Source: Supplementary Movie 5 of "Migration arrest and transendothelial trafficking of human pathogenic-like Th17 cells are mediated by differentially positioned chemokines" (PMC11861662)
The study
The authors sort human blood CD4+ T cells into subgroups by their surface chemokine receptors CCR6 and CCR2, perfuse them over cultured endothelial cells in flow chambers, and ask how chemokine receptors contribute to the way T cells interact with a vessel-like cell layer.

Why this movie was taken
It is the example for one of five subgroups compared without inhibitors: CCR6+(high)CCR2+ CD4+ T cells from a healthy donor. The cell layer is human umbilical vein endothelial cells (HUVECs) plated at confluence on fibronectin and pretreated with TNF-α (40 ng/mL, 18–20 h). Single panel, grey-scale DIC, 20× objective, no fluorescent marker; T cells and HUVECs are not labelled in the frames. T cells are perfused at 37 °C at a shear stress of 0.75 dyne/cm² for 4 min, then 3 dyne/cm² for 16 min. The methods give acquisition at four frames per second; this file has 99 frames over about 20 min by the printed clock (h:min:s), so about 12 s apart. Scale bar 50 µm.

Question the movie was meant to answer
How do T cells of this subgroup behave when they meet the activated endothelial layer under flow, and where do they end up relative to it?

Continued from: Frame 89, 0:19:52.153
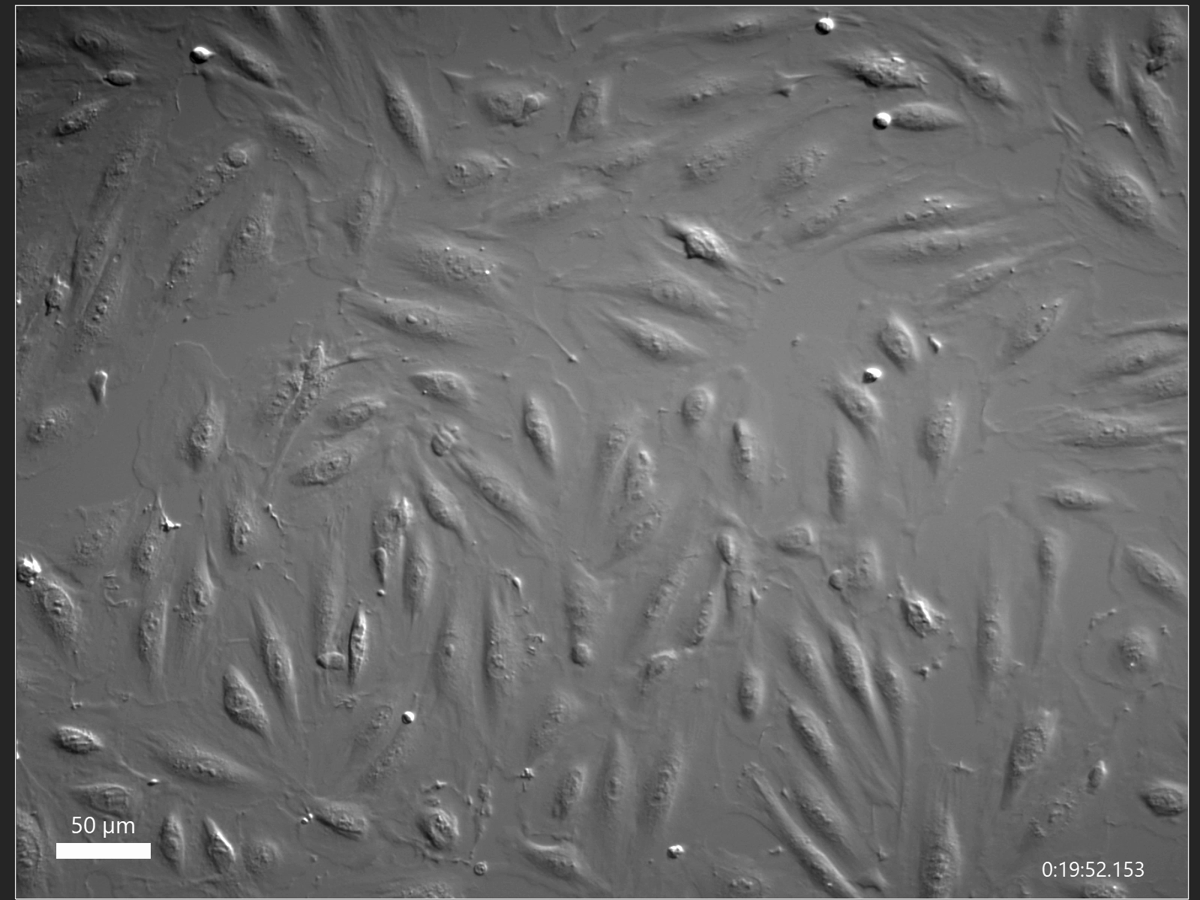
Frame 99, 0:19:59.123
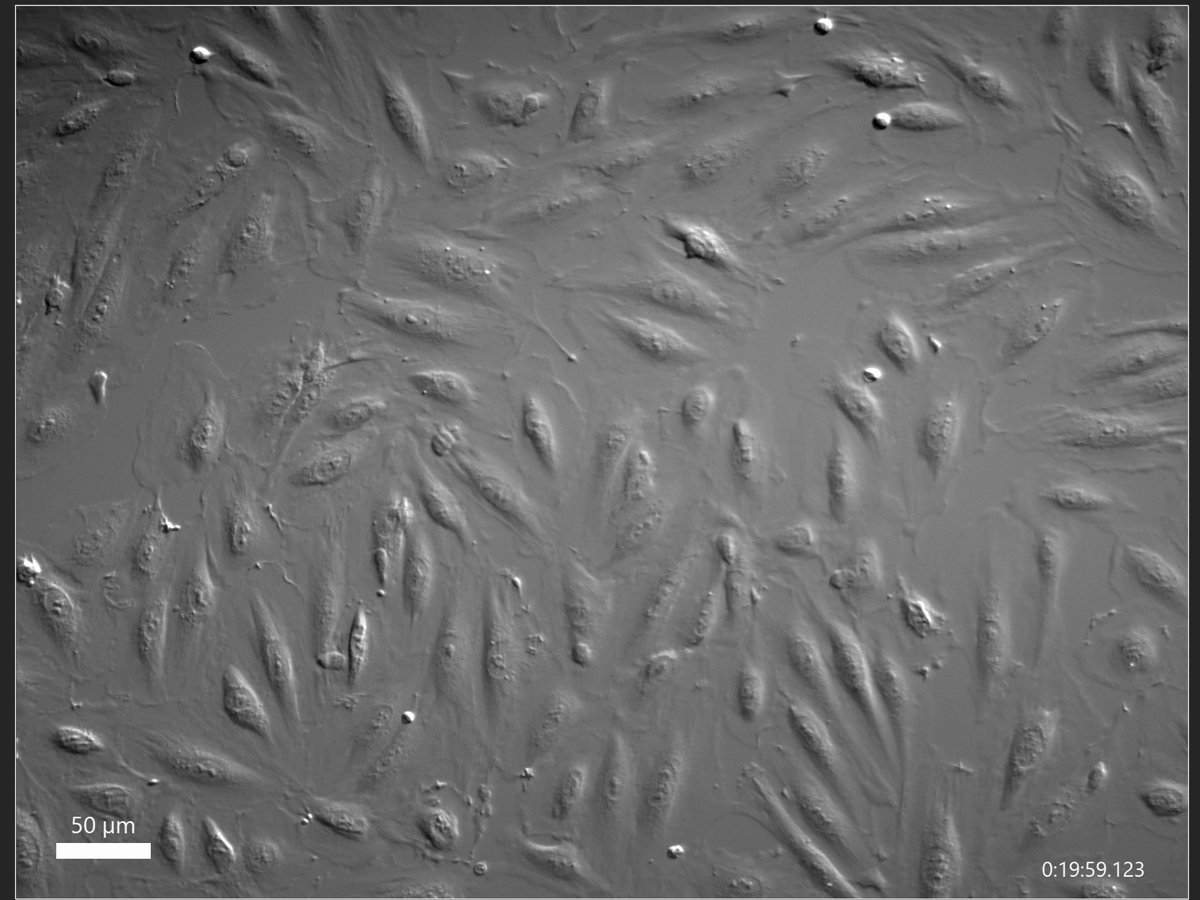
The system does not visibly change over these 7 s, which is too short for crawling or crossing to show, since those steps took tens of seconds to minutes earlier. The attached T cells stay in place without sliding or detaching, and the dim bodies probably beneath the HUVECs keep their positions and shapes. Two passing cells cross the right side as faint streaks, at about 19:54 and 19:57, and neither is caught. T cells are therefore still being delivered, but bonds probably form too slowly at 3 dyne/cm² to stop most of them.

The run thus ends with only four clearly bright T cells on top. Of about 24 bright T cells attached at 5:08, about six later slid away or detached and about 14 dimmed in or near their places. Several dim cells kept moving, so transmigration is probably the main fate of those that held. DIC alone cannot exclude flattening on top, and the roles of CCR6 and CCR2 cannot be read without inhibitors.

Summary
CCR6+(high)CCR2+ T cells progress from capture to arrest, polarisation, crawling and probable transmigration on TNF-α-activated HUVECs. At low shear, passing cells brake and attach, rising from about 16 at 1:59 to just under 30 by 3:43. In other work, selectins and VCAM-1 support such braking, and chemokine signals then activate integrins; none of these molecules is visible here. Some arrested cells change shape within about a minute, and by 3:43 one is probably crawling against the flow.

When shear rises at about 4 min, round cells slip together while polarised cells mostly hold. Weakly bound cells detach, leaving about 24 bright cells at 5:08 and 19 by 8:23. The first probable crossing begins at low shear: an upper-right cell grows a dim lobe by 3:13 and is wholly dim by 5:08. A second starts at 5:36, and many follow after about 9:50. Each time a dim, low lobe grows while the bright part shrinks to a bead and disappears. Only four clearly bright T cells remain at 19:59, while the HUVEC layer looks largely unchanged.

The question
The movie answers partly. Arrest, resistance to shear and crawling, including upstream, are clear (3:43 to 10:18). Of about 24 bright T cells attached at 5:08, roughly 14 end as dim bodies in or near their places, six slide away or detach, and four stay bright on top. The dim ones are probably beneath the endothelium. The best evidence is the stalked bead at top centre (5:36–10:18), the graded dimming right of centre (11:02–12:30 and 14:45–16:13), and dim cells that keep moving (14:30, 19:52). Bright neighbours argue against focus, but DIC cannot exclude flattening on top, and one dimmed cell became bright again at about 13:00. The exact fraction crossing, the receptors responsible and any difference from other subgroups cannot be read from this single run.

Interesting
1. Several T cells keep a bright bead until the end of dimming (3:43, 7:50, 10:18, 15:30, 17:23). It may be a trailing uropod released last, making rear detachment a slow step; at top centre the bead persists for almost three minutes. Moderate confidence; test by confocal imaging of labelled T-cell membrane and endothelial junctions, with myosin II inhibition.

2. The first cell to dim regains bright relief at about 13:00 and fades again by 19:52. It may have crossed back to the top, or only flattened there. Low confidence, from one cell; test by confocal sections in depth.

3. Two T cells, at upper left and upper right, stay mostly round for about 17 min, each just downstream of a HUVEC nucleus. The nuclear bulge may shelter them, or their integrins may be incompletely activated. Low confidence, from two cells; test by reversing the flow and staining for activated LFA-1.

4. Firm arrest precedes most probable crossings by several minutes, although one began within about two and a half. Cells may be searching for permissive sites, or may need further activation signals. Moderate confidence in the delay, low in its cause; test by tracking cells against VE-cadherin-labelled junctions, with separate CCR6, CCR2 or integrin blockade after arrest.

